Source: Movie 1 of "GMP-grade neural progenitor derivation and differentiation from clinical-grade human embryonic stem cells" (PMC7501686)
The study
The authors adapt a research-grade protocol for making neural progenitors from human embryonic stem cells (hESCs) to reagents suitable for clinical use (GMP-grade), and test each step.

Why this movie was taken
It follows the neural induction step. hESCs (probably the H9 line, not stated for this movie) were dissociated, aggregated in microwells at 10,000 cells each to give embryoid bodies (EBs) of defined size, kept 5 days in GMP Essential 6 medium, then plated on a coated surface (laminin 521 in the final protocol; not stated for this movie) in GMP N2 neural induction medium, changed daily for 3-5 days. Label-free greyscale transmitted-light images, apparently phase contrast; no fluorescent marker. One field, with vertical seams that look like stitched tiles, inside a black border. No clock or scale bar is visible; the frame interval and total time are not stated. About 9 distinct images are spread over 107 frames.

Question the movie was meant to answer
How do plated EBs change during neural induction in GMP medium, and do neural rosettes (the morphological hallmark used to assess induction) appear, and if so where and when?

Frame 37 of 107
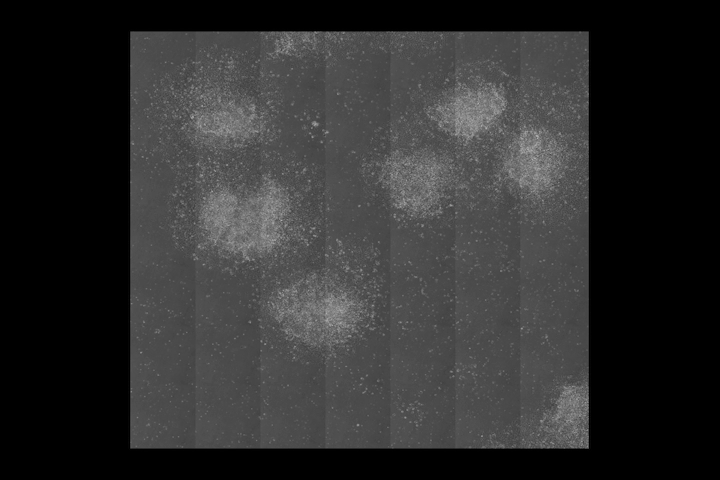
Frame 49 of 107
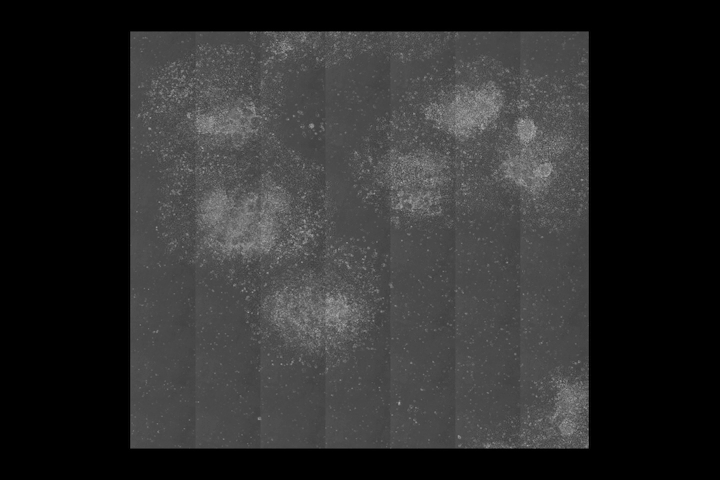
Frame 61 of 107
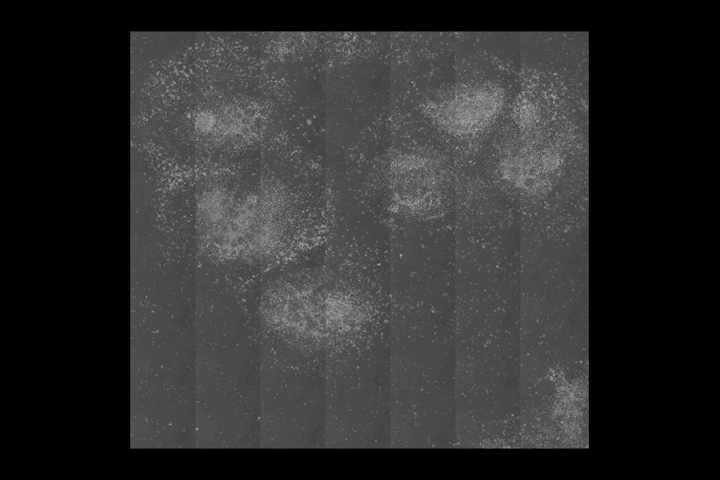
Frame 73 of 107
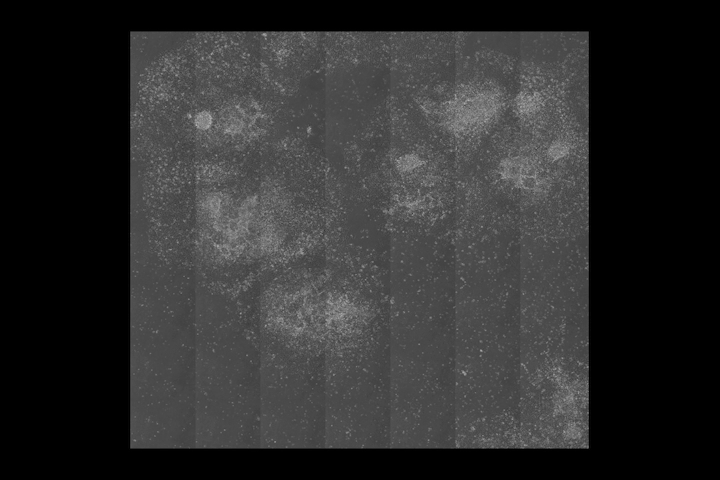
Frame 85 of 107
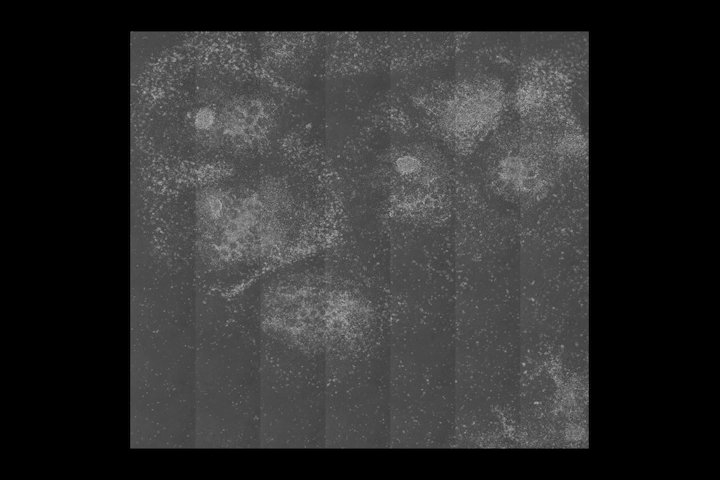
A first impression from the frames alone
Bodies break symmetry: a compact domain forms at one side and the ring-like field develops toward the other. Seen: in the upper-left body the compact domain forms at the left end and rings occupy the other end. In the central body the island condenses at the top and rings fill the lower part. In the two-lobed body the rimmed oval sits in the upper part of one lobe, while rings are clearest along the bridge and lower edge. In the right-hand body the islands form at the upper and outer side, and ridges stay in the remaining core. Known: cells with different adhesion or tension can sort apart. Inference: each body may split into two cell populations, one cohesive and smooth (residual pluripotent, cystic or early epithelial) and one neuroepithelial. The shared layout was not brought out in the notes and could be a self-organised polarity. The sample is only four bodies, and the compact side differs between them.

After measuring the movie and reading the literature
Dense balls form beside rosettes, without shared polarity
In 3 of 6 plated human stem-cell aggregates a small dense ball or ring appeared off-centre while ring-like neural rosettes formed elsewhere in the same aggregate, but it lay consistently opposite the rosettes in only 2 of 6, too few to show a shared polarity.

The tests that would decide the interpretation, marker staining and angles in many bodies, cannot be run on this label-free single field. What follows separates what is seen from what is not tested.

Human embryonic stem-cell aggregates were plated to make neural progenitors. The first reader saw four bodies each split into a compact domain and a ring-patterned field, and suggested two populations sorting along a self-organised polarity.

Of six complete bodies, three gain a lasting compact domain: two clear balls (upper-left, central) and one weaker, late-rimmed ring (two-lobed). The right body's islands move outward and flatten, and the upper-right and bottom bodies form rosettes without a ball. The file has nine images, 12 h apart by the supplement. The balls survive correction for tile shading and a 7.5 px drift. Ring detections are concentrated in the bodies (1.3-2.7 per 1000 px against 0.05-0.42 elsewhere), although counts fluctuate.

The polarity claim does not hold up. The ball lies consistently opposite the rings in 2 of 6 bodies (149-175 deg); the two-lobed body gives 78-122 deg. Objects that cannot overlap in one core tend to face each other anyway. Against a null including this, p is 0.049-0.192 over six settings, with one just below 0.05, on bodies selected for having a domain. Rings are also off-centre in bodies without a ball. Polarity is neither established nor excluded.

I first thought the balls were remnants or lobes that never flattened. A further test went against this. The upper-left and central sites were unremarkable within their cores at f25-37 and became bright later. Only one of three balls lies inside the original outline, and about half of that core does too. Local re-condensation of a spread patch is now my preferred account (about 55%, inferred), supported by rounding in two bodies. Contraction, cell inflow and a change of focus cannot be separated at 12 h intervals. Identity is open: floating human neuroectodermal spheres contain rosettes, so a dense ball need not be non-neural.

The source paper says rosettes form similarly at the centre of the bodies. Its Fig. 2a shows one opaque ball beside rosette patches in MasterShef4, uncommented, with neighbours lacking one. The images of Figure S1, which shows this experiment, could not be opened. The other two movies are the wrong stage. The nearest outside paper, PMC3401209, reports rosettes in the centre of attached bodies with flat cells around. The off-centre ball's time course is what remains, as a small new case of known heterogeneity.

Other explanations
1. Self-organised polarity, ball opposite rings (about 8%).
For: 2 of 6 bodies at 149-175 deg; one of six analysis settings gives p = 0.049.
Against: the two-lobed body at 78-122 deg; the right body has no stable pole; two bodies have no domain. Two objects that cannot overlap in one core tend to be opposite (null median 119-125 deg). The other five settings give p = 0.09-0.19, and the three bodies were selected for having a domain.

2. Two cell identities sorting, e.g. residual pluripotent or cystic against neuroepithelial (about 25%; can overlap with the best explanation). Needs OCT4/PAX6/SOX1 and cadherin staining, which cannot be run here.
For: different texture; adhesion sorting is known in chimeric mouse bodies (PMC3925315).
Against: no marker; a thick neuroepithelial ball could hide its own rosettes.

3. Persistent remnant or lobe of a fused body (about 15%).
For: upper-left body elongated at f1 and its ball entirely inside the f1 outline.
Against: 47% of that core lies inside the f1 outline, so this is near chance; the two-lobed and central balls lie 4.5 and 5.0 px outside it (disc overlap 0.14 and 0.15); upper-left and central sites are not bright at f25-37. The central body was round.

4. Cyst or vesicle (about 15%, mainly the thin-rimmed two-lobed ring).
Against for the other two: filled and bright throughout.

5. Imaging artefact (under 5%).
Against: the balls survive flat-fielding and registration and persist over 3-5 images. Shading does exaggerate left/right differences.

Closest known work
Nearest outside the source: PMC3401209 (opened, passages). hESC embryoid bodies attached in N2 form rosettes in the colony centre after 4-5 days with flat cells around, and rosette cultures are repeatedly heterogeneous. Differs: dual SMAD inhibition, Matrigel, and no dense ball in the passages read. What is left as new: the time course of an off-centre ball condensing while rosettes form, in 2 clear bodies.

PMC7501686 (source, opened): same experiment; shows one unremarked ball in Fig. 2a.

PMC3925315 (opened, passages): mouse chimeric embryoid bodies with different cadherins segregate or envelop. Differs: engineered mixtures, floating, no rosettes.

PMC4692741 (opened, passages): mouse aggregates that polarise in suspension after a Wnt-agonist pulse. Differs: species, stimulus, fates, not plated.

PMC3224699 (opened, passages): floating hESC neuroectodermal spheres contain rosettes, so a dense ball need not be non-neural.

PMC4861799 (opened, passages): variable residual OCT4/NANOG after embryoid-body induction; bulk PCR, no layout.

PMC9218590 (opened, passages): phase-bright layer at the edge of optic vesicle-like structures by day 20; later and a different protocol.

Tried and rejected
- Remnant that never flattened, and lobe origin: my first preference, lowered after a check (sites ordinary at f25-37; only 1 of 3 balls inside the f1 outline, near chance).
- Seam or shading origin of the balls: rejected after flat-fielding; bright halves right of the seams in the bottom and two-lobed bodies are shading.
- Low-threshold f1 segmentation failed; redone.
- First ring-geometry run stopped on a plotting error; rerun for all six bodies.
- Uniform-ring null replaced by a clustered-ring null because rings form contiguous fields.
- Opposite-pole claim: not robust over thresholds and frames.
- The two other movies as repeats: wrong stage.
- Figure S1 images: refused twice.

